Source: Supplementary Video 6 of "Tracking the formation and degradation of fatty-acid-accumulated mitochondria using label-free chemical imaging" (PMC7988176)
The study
The authors use label-free chemical microscopy to follow organelles in living MIAPaCa-2 cancer cells exposed to room temperature (24 °C, called hypothermia) and, in some experiments, rewarmed to 37 °C.

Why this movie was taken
It probably belongs to the time-lapse series of one live cell filmed first at 24 °C and then during rewarming on a heated stage. It is unsure whether this segment is before, during or after the temperature change. The single grey panel is coherent anti-Stokes Raman scattering (CARS), with no dye; brighter means more signal from C–H bonds, mainly CH2 in lipids. Lipid droplets are bright in this channel. There are 100 frames; the paper's usual acquisition time is 2.2 s per image, so about 220 s if that applies. No clock or scale bar is printed.

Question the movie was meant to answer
How do the lipid-rich structures in the cell behave over time under the temperature treatment, and does their position, shape or brightness change?

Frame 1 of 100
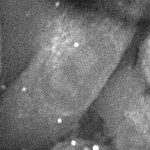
The pancreatic cancer cell in the centre holds only a few compact lipid-rich bodies, whose dense CH2 bonds make them intense points in CARS. One lies beside the granular cytoplasm toward one end, and two lie in the dimmer cytoplasm toward the other; neighbouring cells hold some too. They look like lipid droplets, each a triglyceride and sterol-ester core in a phospholipid monolayer, and I call them droplets for that shape. But in the segment that appears to precede this one, the body beside the granular zone was a thin rod that shortened into a point, and a thread near the side margin was shortening too. The supplement names this series for fatty-acid-accumulated mitochondria, so these two may be rounded, lipid-loaded mitochondria rather than true droplets. Elsewhere, mitochondria that lose membrane potential shorten into spheroids within minutes without fission (PMC5762872). The granular zone is probably membrane-rich ER, Golgi and mitochondria beside the nucleus, which is likely the smoother central region.

In other cells, both droplets (PMC9527339) and mitochondria (PMC8319186) are carried along microtubules by kinesin and dynein. The supplement dates rewarming to about 380 s. As apparently the third 220 s segment of this cell, this one probably starts after that, although no clock confirms it.

The cell looks intact and spread, with a smooth, straight edge along one side and no blebs.

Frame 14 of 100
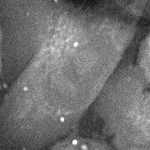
The droplets in the central cell stay caged in its cytoplasm, while the organelles around them keep reshuffling. Over about 29 s, if the usual frame rate applies, the droplet beside the granular zone barely moves. The two at the other end wander back and forth, ending less than about one droplet diameter from where they started. This suggests confined jiggling, perhaps driven by thermal motion and active cytoskeletal forces, or tethering to the ER, rather than sustained motor runs.

Neighbouring cells show more displacement: in the cell below, a large droplet slips out of the field while its dimmer companion shifts the opposite way, into it. Such unequal motion rules out stage drift alone, but cannot separate short motor-driven steps from passive flow.

The granular zone changes its fine texture, probably as mitochondria and ER remodel, so the cytoplasm is not frozen. Droplet brightness shows no lasting trend; brief dimming of one probably reflects movement through focus, not lipid loss. Caged motion alone does not identify the temperature phase.

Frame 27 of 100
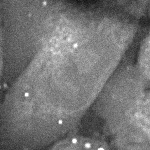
Droplet mobility is now clearly uneven, which weakens a picture of uniform caging. In the central cell, the droplet near the side margin creeps away from the granular zone, netting slightly more than its own diameter in about 29 s at the usual frame rate. It dims midway, then within one frame hops about half a diameter and becomes compact, with roughly half again its earlier signal, which it keeps to the end of the interval. It may have risen into focus, or its lipid may have packed more tightly, since CARS rises steeply with CH2 density; neither needs new lipid. Its partner at that end changes direction, while the droplet beside the granular zone stays put, perhaps tethered to ER.

The clearest run is in the cytoplasm beyond the granular end, possibly a neighbouring cell: a droplet travels over two diameters, mostly in an early burst, then pauses and backs up slightly. This stop-and-go pattern fits microtubule motors, though flow could contribute. The granular organelles look more punctate, probably from rearrangement or focus. Some transport therefore persists, which by itself does not identify the temperature phase.

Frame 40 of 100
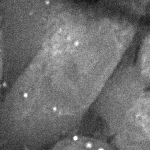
The central cell now carries one droplet inward, its clearest run so far. This droplet, the one nearer the cell's midline at the end opposite the granular zone, starts slowly, covers most of its path in a mid-interval burst lasting about 11 s at the usual frame rate, then nearly stops. It nets about three of its own diameters.

A persistent heading followed by an abrupt pause fits a microtubule run, probably dynein-driven if minus ends lie near the nucleus, though cytoplasmic flow or pulling by attached ER could also do this. It halts near a faint curved band, perhaps perinuclear ER or the nuclear border, where crowding or tethering may hold it. Slight dimming more likely reflects depth than lipid use.

The side-margin droplet barely wanders, and the one beside the granular zone shifts only about half a diameter, so whole-cell drift cannot explain the run. This mobility shows active transport is plausible, but does not identify the temperature phase.

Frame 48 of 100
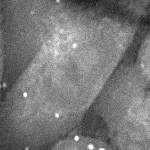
The mobile droplet in the central cell lingers at the curved band before it leaves, now toward the cell's far end and away from the granular zone. It slides for the first 7 s or so (at the usual frame rate), stalls while jittering sideways along the band, then moves off only in the last steps, netting roughly one and a half diameters. The band follows the smooth oval outline of the central region, so it is probably the nuclear border with its perinuclear ER. A temporary hold there remains possible, by crowding or membrane contact, but it is not firm. The departure again fits brief motor engagement, with the heading pointing to kinesin only if plus ends face that margin; pulling by attached ER or local flow remains possible.

The side-margin droplet hardly moves, while the one beside the granular zone creeps about half a diameter further into that zone. The granular organelles now outline small, rounded, lipid-poor spaces, perhaps endosomes or vacuoles between mitochondria and ER, though focus could contribute. Droplet brightness suggests no net lipid change, and this motion alone does not identify the temperature phase.

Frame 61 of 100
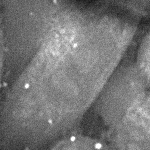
The central cell now mobilises the side-margin droplet, which shows that its earlier stillness was a pause rather than permanent anchoring. It stays put for roughly 20 s (at the usual frame rate), then moves about two diameters toward the granular end, fastest at the start and closing obliquely on the margin. Abrupt release and a steady heading suggest motor engagement on a microtubule, though local flow could contribute.

The midline droplet first shifts toward the straight edge, then reverses and crosses back about two and a half diameters in 9 s. Opposing motors or a track switch could explain this. It ends fainter, probably from moving out of focus rather than losing lipid.

The droplet beside the granular zone stays nearly still, and one in a neighbouring cell makes a separate, earlier jump, so stage drift cannot explain these runs. The rounded spaces in the granular zone are less distinct, weakening their reading as stable vacuoles. The late activity could be chance and does not by itself indicate rewarming.

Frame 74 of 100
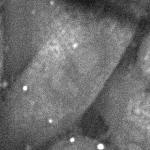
The central cell's droplets have returned to confined wandering, so the burst of transport in the previous interval was transient. The side-margin droplet first creeps slightly further toward the granular end, then reverses and backs up by about one diameter over roughly 15 s (at the usual frame rate) before stalling. Opposing motors could do this, but so could elastic recoil of the surrounding cytoskeleton or local flow. The midline droplet only jiggles, and it regains a compact, bright signal, supporting the view that its earlier fading was movement out of focus rather than lipid loss.

The droplet beside the granular zone remains nearly fixed. Beyond that end, another droplet stays almost still, jumps nearly two diameters late, then partly returns, so activity is intermittent and local rather than synchronised across cells. The distinct puncta of the granular zone blur and its brighter texture shifts, probably through organelle rearrangement, though focus may contribute. This renewed quiet gives no evidence of a steady rise in motility that would suggest rewarming.

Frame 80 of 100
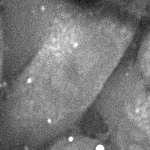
The central cell restarts transport of its side-margin droplet, so the quiet of the last interval was only a pause. The droplet sits almost still for about 7 s (at the usual frame rate), releases abruptly, and travels nearly two diameters toward the granular end, fastest in its first step. It now runs nearly parallel to the margin, a heading about 20 degrees off its earlier run. The same general direction suggests a shared array of microtubules, but a single reused track is not established. Dynein is a reasonable guess if minus ends gather near the granular zone, though local flow remains possible.

Beyond that end, another droplet, possibly in a neighbouring cell, also speeds up around then, but in roughly the opposite direction. It covers over two diameters before nearly stopping. The opposed headings rule out stage drift, and two coinciding starts are too few to suggest a shared trigger such as rewarming.

The midline droplet and the one beside the granular zone barely shift. Their brief dimming recovers, giving no sign of lipid loss.

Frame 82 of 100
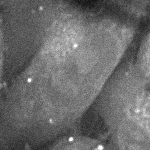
The side-margin droplet in the central cell has stopped after its run, staying within a small fraction of its diameter for about 4 s at the usual frame rate. It has neither rebounded nor continued, which fits motor disengagement or a stall against crowded cytoplasm. The midline droplet shifts about a third of a diameter toward the straight edge and fades, while the one beyond the granular end drifts about half a diameter in the opposite direction. Neither displacement is large enough to call a motor run.

In the cell below, the largest droplet, already cut by the edge of the field, disappears in one step, and a smaller droplet with a faint companion is left in its place. The large one most simply slid out of the field or out of focus, exposing its neighbours; shrinkage or fission in about 2 s is very unlikely. The central cell's granular zone loses contrast as the surrounding cytoplasm also dims, so lower signal or a small change in depth probably contributes there. This interval offers no evidence of lipid loss or a temperature response.

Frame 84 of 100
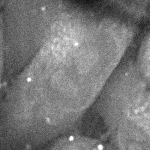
The central cell's granular zone regains its fine, net-like texture within about 4 s at the usual frame rate, once more outlining small lipid-poor spaces. The surrounding cytoplasm brightens too, so restored focus or signal explains this better than rapid membrane synthesis. The net is probably mitochondria and ER, and some of the new pattern may be real rearrangement.

In the cell below, the large droplet does not return although focus or signal has recovered, which favours its having moved away rather than blurred. The smaller droplet stays, with a trace of its companion still at the edge of the field.

The midline droplet reverses its last shift, moving about half a diameter away from the straight edge, mostly in the second half. It stays dim, probably because it sits out of focus. The droplet beyond the granular end also turns back, by about half a diameter. These reversals fit tethered or caged wandering better than sustained motor runs. The side-margin droplet remains parked, so its pause continues and gives no sign of a change in transport.

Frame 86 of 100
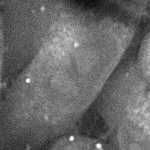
The central cell's droplets stay in confined motion over these 4 s or so (at the usual frame rate). The side-margin droplet slips back about a third of a diameter, away from the granular end, so its stop is not rigid; slack in a tether or the surrounding cytoskeleton could allow this. The midline droplet shifts about half a diameter toward the granular end and keeps dimming. As it fades, a curved, tail-like strand shows beside it, perhaps an ER tubule or a mitochondrion that it touches or belongs to. The one beside the granular zone barely moves. None of these qualifies as a motor run.

The granular zone briefly shows beaded, thread-like elements, probably mitochondria or ER, which then blur into a few puncta. A neighbouring cell's granular cytoplasm loses contrast too, so focus or signal probably contributes, and the net I described last time is not a stable structure. Within the smoother central region, two paler patches remain, separated by a dim cleft; they may be protein-rich nucleoli, but this is a guess. Nothing here indicates lipid loss or identifies the temperature phase.

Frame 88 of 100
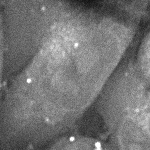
A neighbouring cell gives the clearest change: droplets in the cell below shift inward from the edge of the field, and a second one comes into view pressed against the droplet already seen there. It shows first as a tail and then as a bright body within about 4 s at the usual frame rate. Because the first droplet moves inward as the second appears behind it, this is most simply a touching pair carried into view, with focus perhaps contributing; neither fission nor fusion is seen.

In the central cell, droplets remain caged. The midline droplet reverses its last shift, moving less than half a diameter away from the granular zone, mostly in the first step, and brightens slightly, as expected on regaining focus. The side-margin droplet shifts about a quarter diameter inward, and the one beside the granular zone holds its place.

A thin curved line near the straight edge, probably part of the nuclear border, fades by the end, so focus or signal is probably still changing. Nothing suggests lipid gain or identifies the temperature phase.

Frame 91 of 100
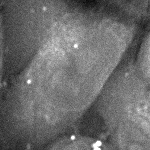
The lipid droplets of the cell below are packed in a cluster whose members shift against one another. The touching pair from my last note becomes a three-lobed group within about 7 s at the usual frame rate, with the clearest change in the final step. The third lobe probably swung into view from beyond the edge of the field, which cuts the cluster, while staying in contact. Fission or new synthesis is unlikely this fast, and no fusion is seen.

In the central cell, the midline droplet holds still, hops nearly one diameter toward the granular end, then slips partly back while fading. A short hop with partial return fits tethered or caged motion, and the fading suggests movement out of focus rather than lipid loss, though it is now so faint that lipid loss cannot be excluded. The side-margin droplet stays parked and the one beside the granular zone creeps only about a quarter diameter.

The granular puncta soften here, while a neighbour's sharpen around a small lipid-poor space, so local organelle movement or tilt probably contributes alongside focus. None of this identifies the temperature phase.

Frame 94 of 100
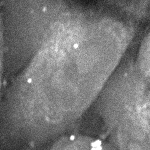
The central cell's droplets stay in confined motion over these 7 s or so (at the usual frame rate). The side-margin droplet creeps about a quarter diameter toward the granular end, mostly in the first step, then stalls, while the one beside the granular zone keeps its place. The faint midline droplet drifts about half a diameter away from the granular zone. It sits at the end of a pale arc that shows better now. The arc curves outside the oval nuclear outline, so it is probably not the nuclear border but a separate thread, perhaps an ER tubule or a mitochondrion. Contact could be restraining the droplet, or droplet and thread may be parts of one organelle, but they may only overlap in depth.

In the cell below, the three-lobed cluster holds until the third frame, then packs into a broader group. Its droplets probably shifted while docked; blurred boundaries do not show fusion.

The granular zone concentrates into one punctum, then shows short threads, probably mitochondria or ER. The paler central patches persist across the dim cleft, consistent with nucleoli but not proof. Nothing indicates lipid gain or identifies the temperature phase.

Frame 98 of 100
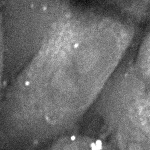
The central cell releases its side-margin droplet from its pause, and it backs away from the granular end by about four-fifths of its diameter in 9 s or so (at the usual frame rate), moving most in the last two steps. The droplet beside the granular zone barely moves, so stage drift cannot explain this. Because the retreat is slow, elastic recoil, a slack tether or local flow is at least as likely as a kinesin run.

Beyond the granular end, a faint droplet holds still, then shifts by more than a diameter in one step and sharpens while its brighter neighbour stays put; a second droplet entering focus could look the same. The midline droplet remains at the end of the pale arc, now a clearer hook outside the nucleus. This modestly strengthens the idea that the two are joined, whether as a droplet on an ER tubule or as the swollen tip of a curved mitochondrion.

In the cell below, the cluster opens back into distinct lobes, weakening any case for fusion. The side-margin and granular-zone droplets keep their signal, and this asynchronous motion still does not identify the temperature phase.

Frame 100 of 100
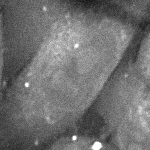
The droplet cluster in the cell below packs together again: its separate lobes close within the first step into one mass with a side shoulder, then become a compact, nearly single outline about 4 s after they were distinct (at the usual frame rate). The cluster has closed and reopened before, so rolling or stacking of docked droplets is likelier than fusion. The saturated signal hides any boundaries, the edge of the field cuts the cluster, and the movie ends before reopening could test this.

In the central cell, the side-margin droplet continues its slow retreat by about a third of its diameter, while the one beside the granular zone holds still. The midline droplet fades but stays at its hook, whose curved end weakens while a faint strand shows above it, probably an ER tubule or mitochondrion changing shape or depth. The droplet's peak is now about a third of its starting value; depth is the simplest reason, but lipid loss is not excluded. Beyond the granular end, the faint droplet disappears, favouring movement through focus there.

The segment ends with intermittent, local transport that by itself identifies neither cooling nor rewarming.

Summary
The central MIAPaCa-2 cell holds a few compact lipid-rich bodies, called droplets here for their shape, which jiggle in crowded cytoplasm and sometimes travel. In other cells, microtubule motors drive such runs and ER contacts hold droplets (PMC9527339); neither is labelled here. Times assume 2.2 s per frame.

For the first 29 s, this cell's droplets mostly wandered. By 57 s the side-margin droplet had crept away from the granular zone, brightening by about half near 53 s and staying bright. Between 57 and 86 s the midline droplet ran inward by about three diameters to the nuclear border, lingered, and moved back out by 103 s. Between 103 and 132 s the side-margin droplet ran toward the granular end, and the midline droplet crossed back from the straight edge; the side-margin one partly retreated by 161 s, ran again by 174 s, paused, and backed up from about 205 s. The droplet beside the granular zone stayed within about half a diameter of its starting place. The midline droplet faded and ended at the tip of a curved thread outside the nucleus. The granular zone, probably ER, Golgi and mitochondria, kept changing texture, partly through focus. In the cell below, a droplet cluster shifted into view at the field edge after about 190 s. The central cell kept its spread shape without blebs.

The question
The movie answers this partly. Positions change unevenly: the midline droplet nets about two and a half diameters (frames 1 and 100), the side-margin droplet moves both ways (1, 48, 82, 100), and the one beside the granular zone nearly stays put. Shape changes little; no rods round up here, although they do in the apparently preceding segment. Two brightness changes last: the side-margin droplet's step up (23 to 24) and the midline droplet's fall to about a third of its starting peak (80 to 100). Depth or tighter packing could explain them without lipid gain or loss, but the fall could also be lipid loss. The mass in the cell below (100) is best read as packing, and fusion is not excluded.

File order, cell position and the supplement's rewarming time of about 380 s place this segment after rewarming began, probably but not certainly. Rods in the apparent cold segment also shift position, so motion alone does not reveal temperature, and there is no unwarmed control.

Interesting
1. The body beside the granular zone was a rod in the apparently preceding segment, where it shortened into a point at this place; the side-margin body may have come from a shortening thread. They may be rounded, fatty-acid-loaded mitochondria. I am confident of the rod-to-point change, moderately of the mitochondrial identity, and not that rewarming caused it. Mitochondrial and droplet labels through the same rewarming, beside an unwarmed cell, would test this.

2. One cell holds both nearly fixed and mobile bodies (frames 1 to 100). The side-margin one ran twice toward the granular end (57 to 62, 77 to 81), on headings about 20 degrees apart, then backed up slowly (94 to 100). Motors, tethers or recoil could explain this. My confidence is high for the difference, low for the mechanism. Labelled microtubules and ER, with and without nocodazole, could separate these.

3. The midline droplet fades into the tip of a curved thread (frames 84 to 100). It may be a droplet on an ER tubule or the swollen tip of a mitochondrion. I am fairly confident of the association in projection, not of attachment. Three-dimensional CARS with ER and mitochondrial labels could show whether they join and whether lipid leaves the droplet or it only changes depth.

